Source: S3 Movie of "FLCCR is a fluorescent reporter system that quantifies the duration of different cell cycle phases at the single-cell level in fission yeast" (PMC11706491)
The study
The authors build a Schizosaccharomyces pombe strain carrying four fluorescent markers, meant to time cell cycle phases in single, unsynchronised cells, and test it in several genetic backgrounds.

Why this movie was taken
It is one of the tests of the reporter in a known cell cycle mutant. The cells carry cdc25-22, a temperature-sensitive allele of the phosphatase that activates the CDK Cdc2, and grow in minimal medium (EMM) at 30°C, a semi-permissive temperature. Magenta: mCherry-Pcn1 (nuclear; punctate during S phase) and mCherry-RitC (cell membrane). Cyan: Sid2-GFP (spindle pole body and division site). Green: SynCut3-mTagBFP2 (nuclear in mitosis, cytoplasmic in S and G2). Single merged panel; each frame is an Airyscan confocal maximum projection through 3 µm (0.75 µm steps), every 3 min for 10 h; clock printed at top left. Scale bar 10 µm.

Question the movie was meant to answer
How do these mutant cells grow and divide, and how long do they spend in each cell cycle phase, as read from the markers?

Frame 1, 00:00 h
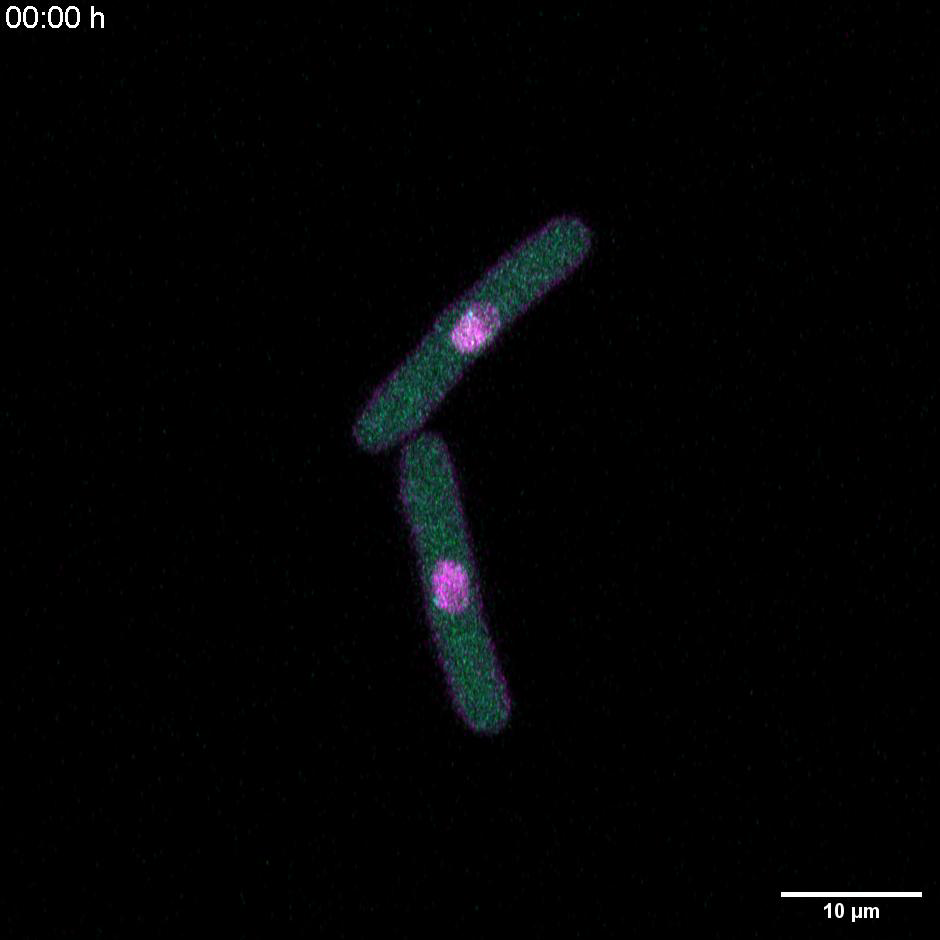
Two fission yeast cells are in G2, still growing while they wait for enough Cdc25 activity to enter mitosis. These rods elongate at their tips, hold the nucleus at mid-cell and divide there. Through G2, Wee1 keeps the CDK Cdc2 phosphorylated and inhibited; Cdc25 removes that phosphate. Wild-type cells carrying the same markers enter mitosis and divide at about 15–17 µm. With the weakened cdc25-22 phosphatase at 30°C, the switch should still fire, but later and at greater length. Both cells fit this: each is already about 22 µm long with one central nucleus and no septum.

The markers agree. SynCut3 is spread through the cytoplasm and is present in the nucleus too, but without the strong nuclear concentration expected once CDK drives it inside. Pcn1, the PCNA sliding clamp, fills the nucleus without clear replication foci, arguing against S phase; the dimmer side of the upper cell's nucleus is probably the nucleolus. Sid2, a kinase of the septation pathway, marks a small spot at the nucleus, clearest in the upper cell, consistent with the spindle pole body, and no division-site band is present. RitC outlines each cell's membrane.

The movie asks how long this G2 lasts, and whether the later phases shorten or change in such large cells.

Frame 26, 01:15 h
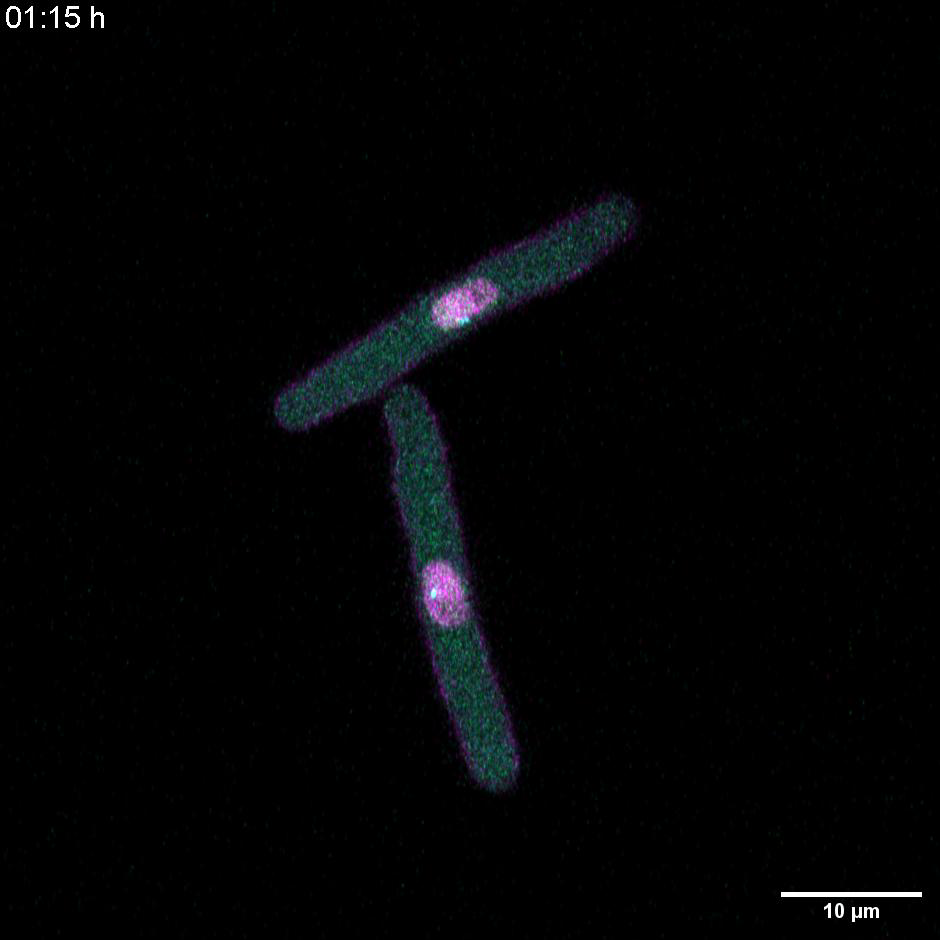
Both cells are still in G2 and have spent the whole interval growing, which is what weak Cdc25 should do: biosynthesis continues while Cdc2 stays short of the activity needed for mitosis. Each rod has lengthened from about 22 to 30 µm, roughly 0.1 µm per minute, without a septum. Growth is clearly bipolar in the lower cell, and both nuclei remain near mid-cell, probably centred by microtubules pushing against the tips.

The nuclei have also enlarged, by about 40% in projected area, as expected if nuclear size scales with cell size. Pcn1 still fills them without clear replication foci, so the enlargement need not mean more DNA. Sid2 is now distinct at one spot on each nucleus, slightly extended in the upper cell, but no separated spindle poles are visible. SynCut3's nuclear-to-cytoplasmic signal has crept up by about 30% in both cells. A slow rise in CDK activity through G2 could do this, as could a thicker nucleus, but there is no abrupt import that would mark mitosis.

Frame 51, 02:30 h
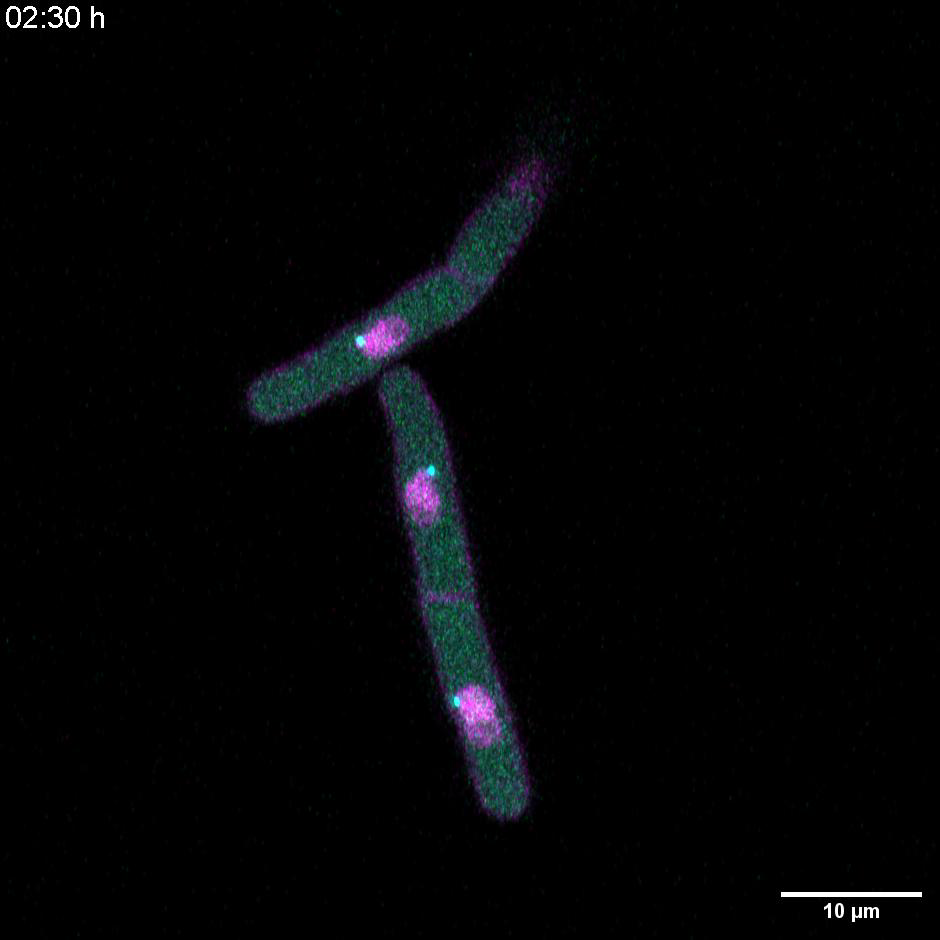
Both cells have finally crossed the mitotic threshold, and each has become two septated daughters. Cdc25, though weak, has released enough Cdc2 activity: nuclear SynCut3, until then rising only slowly, climbs steeply from about 01:36, and two Sid2-marked poles separate on each nucleus by 01:39–01:42. By 01:54 the nuclei had segregated with a pole at each outer end, the poles parting at a little over 1 µm per minute, as expected if the spindle elongates closed nuclei apart. The lower cell's two nuclei are unequal, about 8 and 13 µm² in projection, after a spindle that left much of the nucleus beyond one pole. From 02:00 Sid2 gathers at the division site, and by 02:06 SynCut3 was leaving, consistent with falling CDK activity; RitC membrane now crosses there.

Tip growth slowed sharply during division: the lower cell gained under 2 µm after 01:39. Pcn1 crowds into part of each nucleus around 02:03–02:09, which could be early S phase overlapping septation or exclusion from a re-forming nucleolus; wild-type nuclei do the same at septation, and no foci are resolved. Daughters of about 16 µm are born at roughly wild-type division length, so G1 is probably brief. The upper pair bends at its septum, perhaps starting to separate, and one daughter tilts out of the imaged depth, hiding its nucleus.

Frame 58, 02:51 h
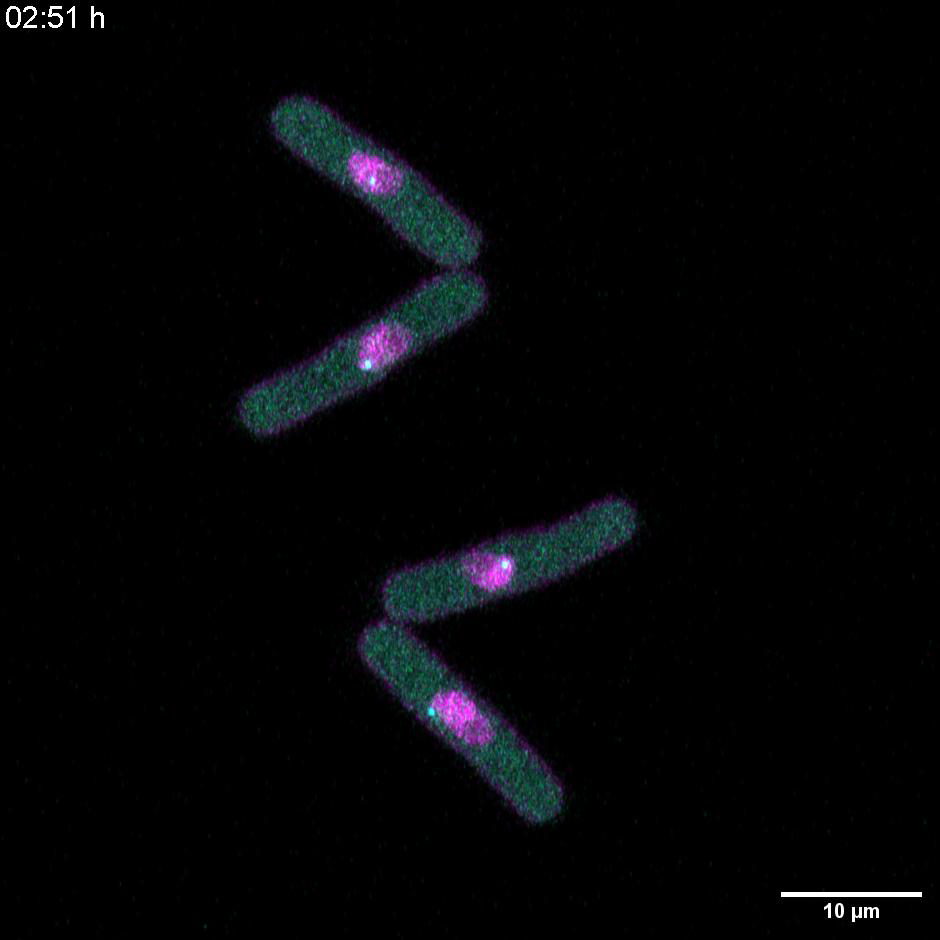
Both pairs have come almost completely apart, turning two divisions into four cells. Each septum gives way unevenly: the daughters hinge within minutes and, by 02:42, touch only at one edge of their now rounded new ends. In fission yeast, glucanases digest the primary septum and surrounding wall while turgor bulges the new ends; a wall that tears first on one side would probably swing the daughters into these V shapes. The formerly tilted daughter swings back into the imaged depth, confirming that all four inherited one nucleus. The lower sisters' nuclei are still unequal, about 11 and 14 µm², with both in focus, so the mismatch comes from nuclear partition rather than depth.

Sid2 remains at one spot per nucleus and is no longer at the division site. SynCut3 is not concentrated in the nuclei, so CDK activity remains below its mitotic level. Pcn1 is textured, with a dimmer, probably nucleolar region, but lacks clear foci; late S or early G2 both fit. The daughters now measure about 18–20 µm, a gain of roughly 2 µm that includes bulging new ends and probably resumed growth. They begin their next G2 already longer than wild-type dividing cells.

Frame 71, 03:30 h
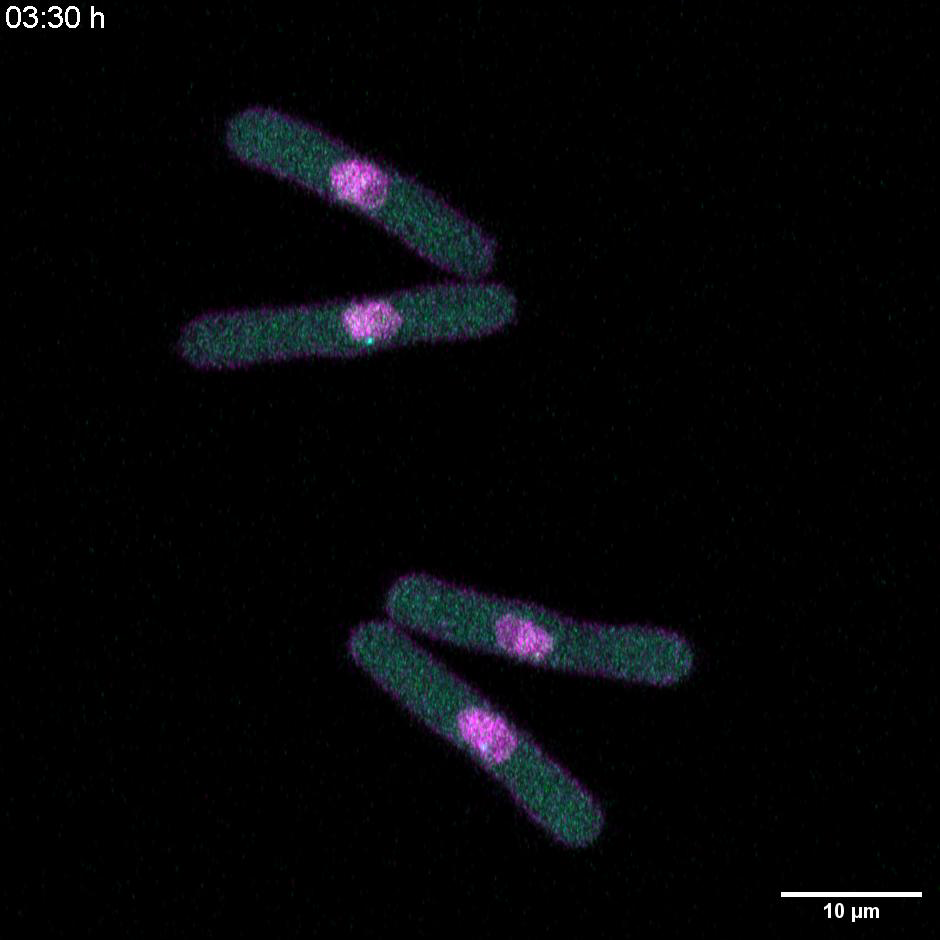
All four daughters are now growing through what looks like G2, with weak Cdc25 again letting size accumulate before mitosis. They have lengthened from about 18–20 to 22–24 µm in 39 minutes, close to the mothers' rate, so tip growth has recovered from its slowdown during division. Its split between old and new ends cannot be read reliably here.

Pcn1 fills each nucleus without sustained bright foci, making G2 likelier than S phase, though the S/G2 boundary remains unresolved. SynCut3 shows no strong nuclear import, and Sid2 appears as a single spot where visible, arguing against mitotic entry. The lower sisters' nuclei have both grown, but one is still about 30% larger (12 versus 15 µm²), narrower than the 1.7-fold gap at anaphase; in other work on wild-type and pom1 mutant cells, abnormal nucleus-to-cell ratios are likewise corrected, generally within one cycle (PMC6899009).

One upper-pair nucleus tapers toward its Sid2-marked pole around 03:12, then rounds up again; interphase microtubules attached at the pole probably tug or push on it. The V-shaped pairs keep folding closed about the same touching ends, so a wall remnant may still hinge them.

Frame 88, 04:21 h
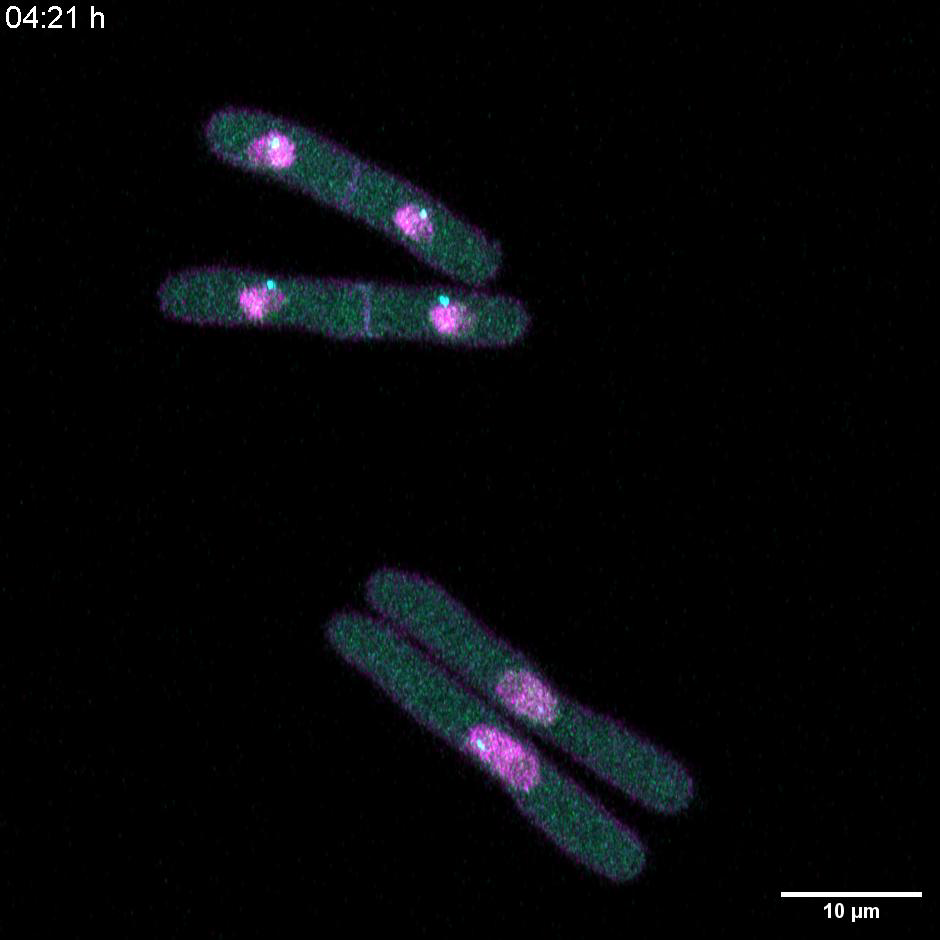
The upper sisters have crossed the Cdc2 threshold again, about two hours after their mother, while the lower sisters remain in a prolonged G2. In both upper cells SynCut3 was nuclear and the Sid2-marked poles were paired by 03:48, and nuclei had segregated by 04:03. By 04:12 SynCut3 had largely left and Sid2 formed a strong division-site band; it has since faded there, leaving RitC membrane across mid-cell. This pace resembles the mothers' division, so weak Cdc25 seems mainly to delay entry. The poles no longer lead at the outer ends, probably because the spindles disassembled and the nuclei turned. Pcn1 is concentrated in part of each daughter nucleus, consistent with S phase, though foci are unresolved.

The upper cells gained only about 2 µm; the lower ones gained about 6, reaching 28–29 µm unseptated. Sisters that entered together at roughly 22 and 25 µm suggest timing or inherited state matters alongside length. One lower nucleus looks paler, perhaps early SynCut3 entry.

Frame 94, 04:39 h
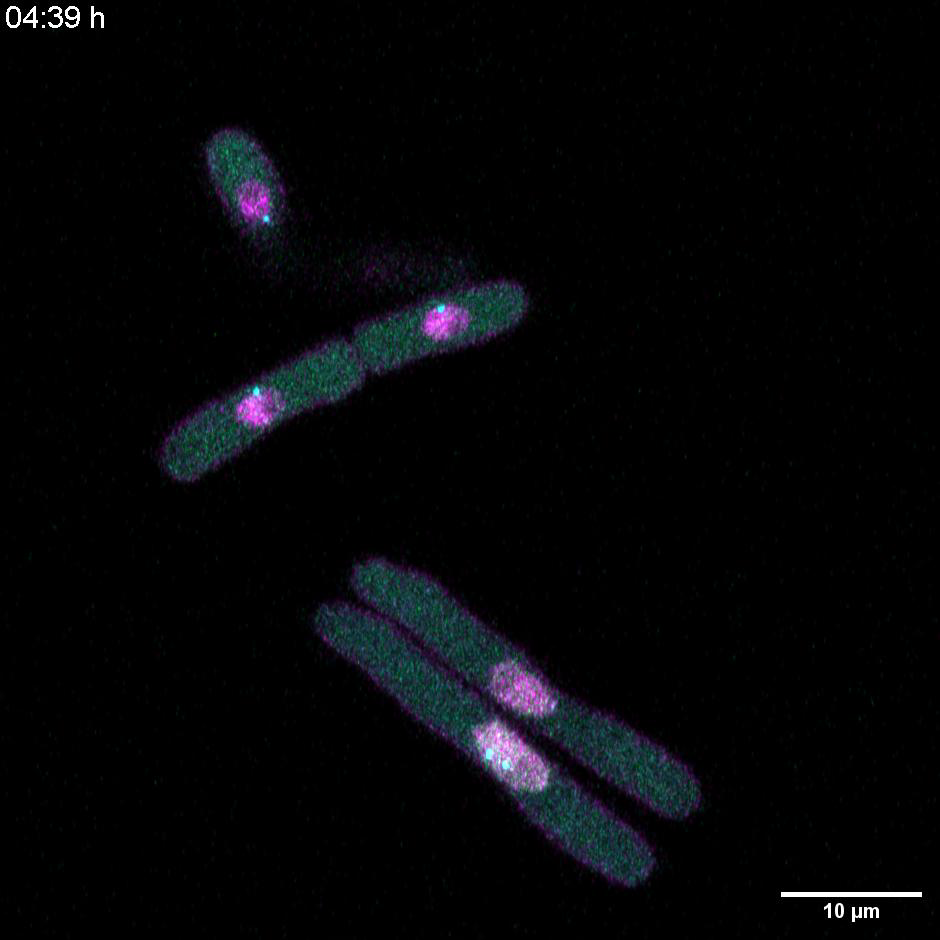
One lower sister has now entered mitosis, about 50 minutes after both upper cells, so related cells reach the Cdc2 threshold at very different times and lengths. SynCut3 builds up in its nucleus from about 04:33, and by 04:39 its single Sid2-marked pole has become two, about 1.5 µm apart, consistent with a short spindle. It enters at about 30 µm, against 22 and 25 µm for the upper cells. Its sister, about 30 µm and still growing, has a nucleus no more than slightly pale and no visible pole pair; the paleness I noted there at 04:21 was not full entry, and the other sister has overtaken it. The sister that enters first is the one that inherited the larger nucleus (about 20 versus 15 µm² now), at much the same cell length, so nuclear inheritance could bias timing, though one pair cannot show that.

The upper cells are separating, roughly 48 minutes after mitotic entry. One pair bends sharply at its septum by 04:36 and is notched on one side by 04:39, again suggesting uneven wall failure. The other abruptly tilts partly out of the imaged depth at 04:33, probably hinging the same way. Pcn1 shows no resolvable foci, so the end of S phase remains uncertain.

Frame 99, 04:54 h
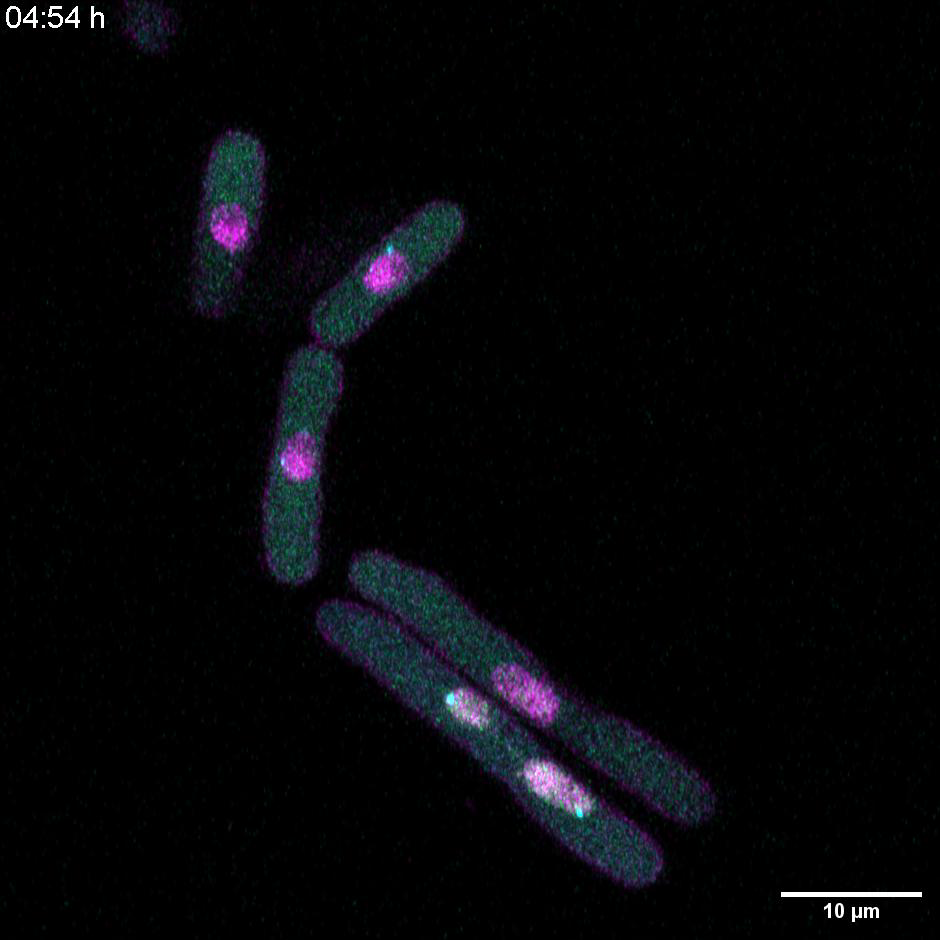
The lower sister that entered mitosis has gone through anaphase, with its spindle pulling one nucleus into two. The Sid2-marked poles part slowly at first, from about 1.5 µm at 04:39 to 5 µm at 04:48, then reach 12 µm by 04:54, a little over 1 µm per minute, and the nucleus stretches, pinches and divides with a pole leading each half. SynCut3 is still nuclear, so mitotic exit is incomplete. The cell barely lengthens, unlike its unseptated sister, which gains about 1 µm. The two nuclei are unequal (about 8 and 14 µm² in projection), much as its mother's were; before they parted, a large share of the nucleus lay beyond one pole, so an off-centre spindle is a likely reason. Without a DNA marker, unequal nuclear partition cannot be separated from chromosome mis-segregation. The sister's nucleus is no paler than before, so it has not committed to mitosis.

The visible upper daughters fold about one edge as their new ends round, supporting uneven wall failure. They measure about 17 and 13.5 µm, so they restart growth from different sizes. In the shorter one, the pole projects from a tapered nucleus at 04:45 and then swings back, again probably microtubule force.

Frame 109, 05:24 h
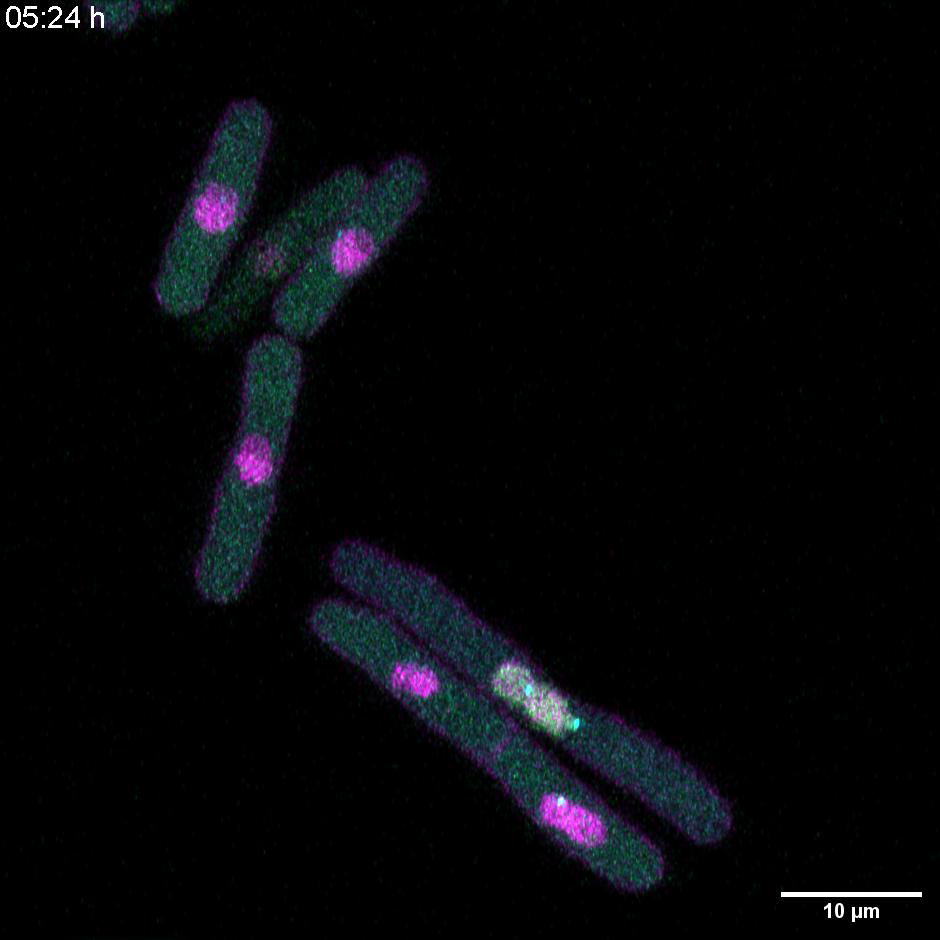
The last lower sister has now entered mitosis, about 45 minutes after its sibling and at roughly 34 µm. SynCut3 starts to build up in its nucleus at about 05:18; by 05:24 it fills the nucleus and two Sid2-marked poles lie about 4 µm apart. The spindle they imply is longer than a short metaphase one and sits toward one end of the elongated nucleus.

Its sibling finishes mitosis quickly: by 05:00 Sid2 marks mid-cell and SynCut3 is fading from both nuclei, and RitC membrane crosses there by 05:24. Pcn1 is unevenly concentrated in nuclei that are distorted around 05:03, so S phase is possible but not resolved. The septum is nearly central, yet the nuclei remain unequal, which favours truly unequal nuclear partition over a depth effect; an off-centre spindle could cause this, though chromosome content is unknown.

The two measurable upper daughters have each grown about 2 µm, with no strong nuclear SynCut3, consistent with G2. The fourth daughter reappears faintly, still mostly outside the imaged depth.

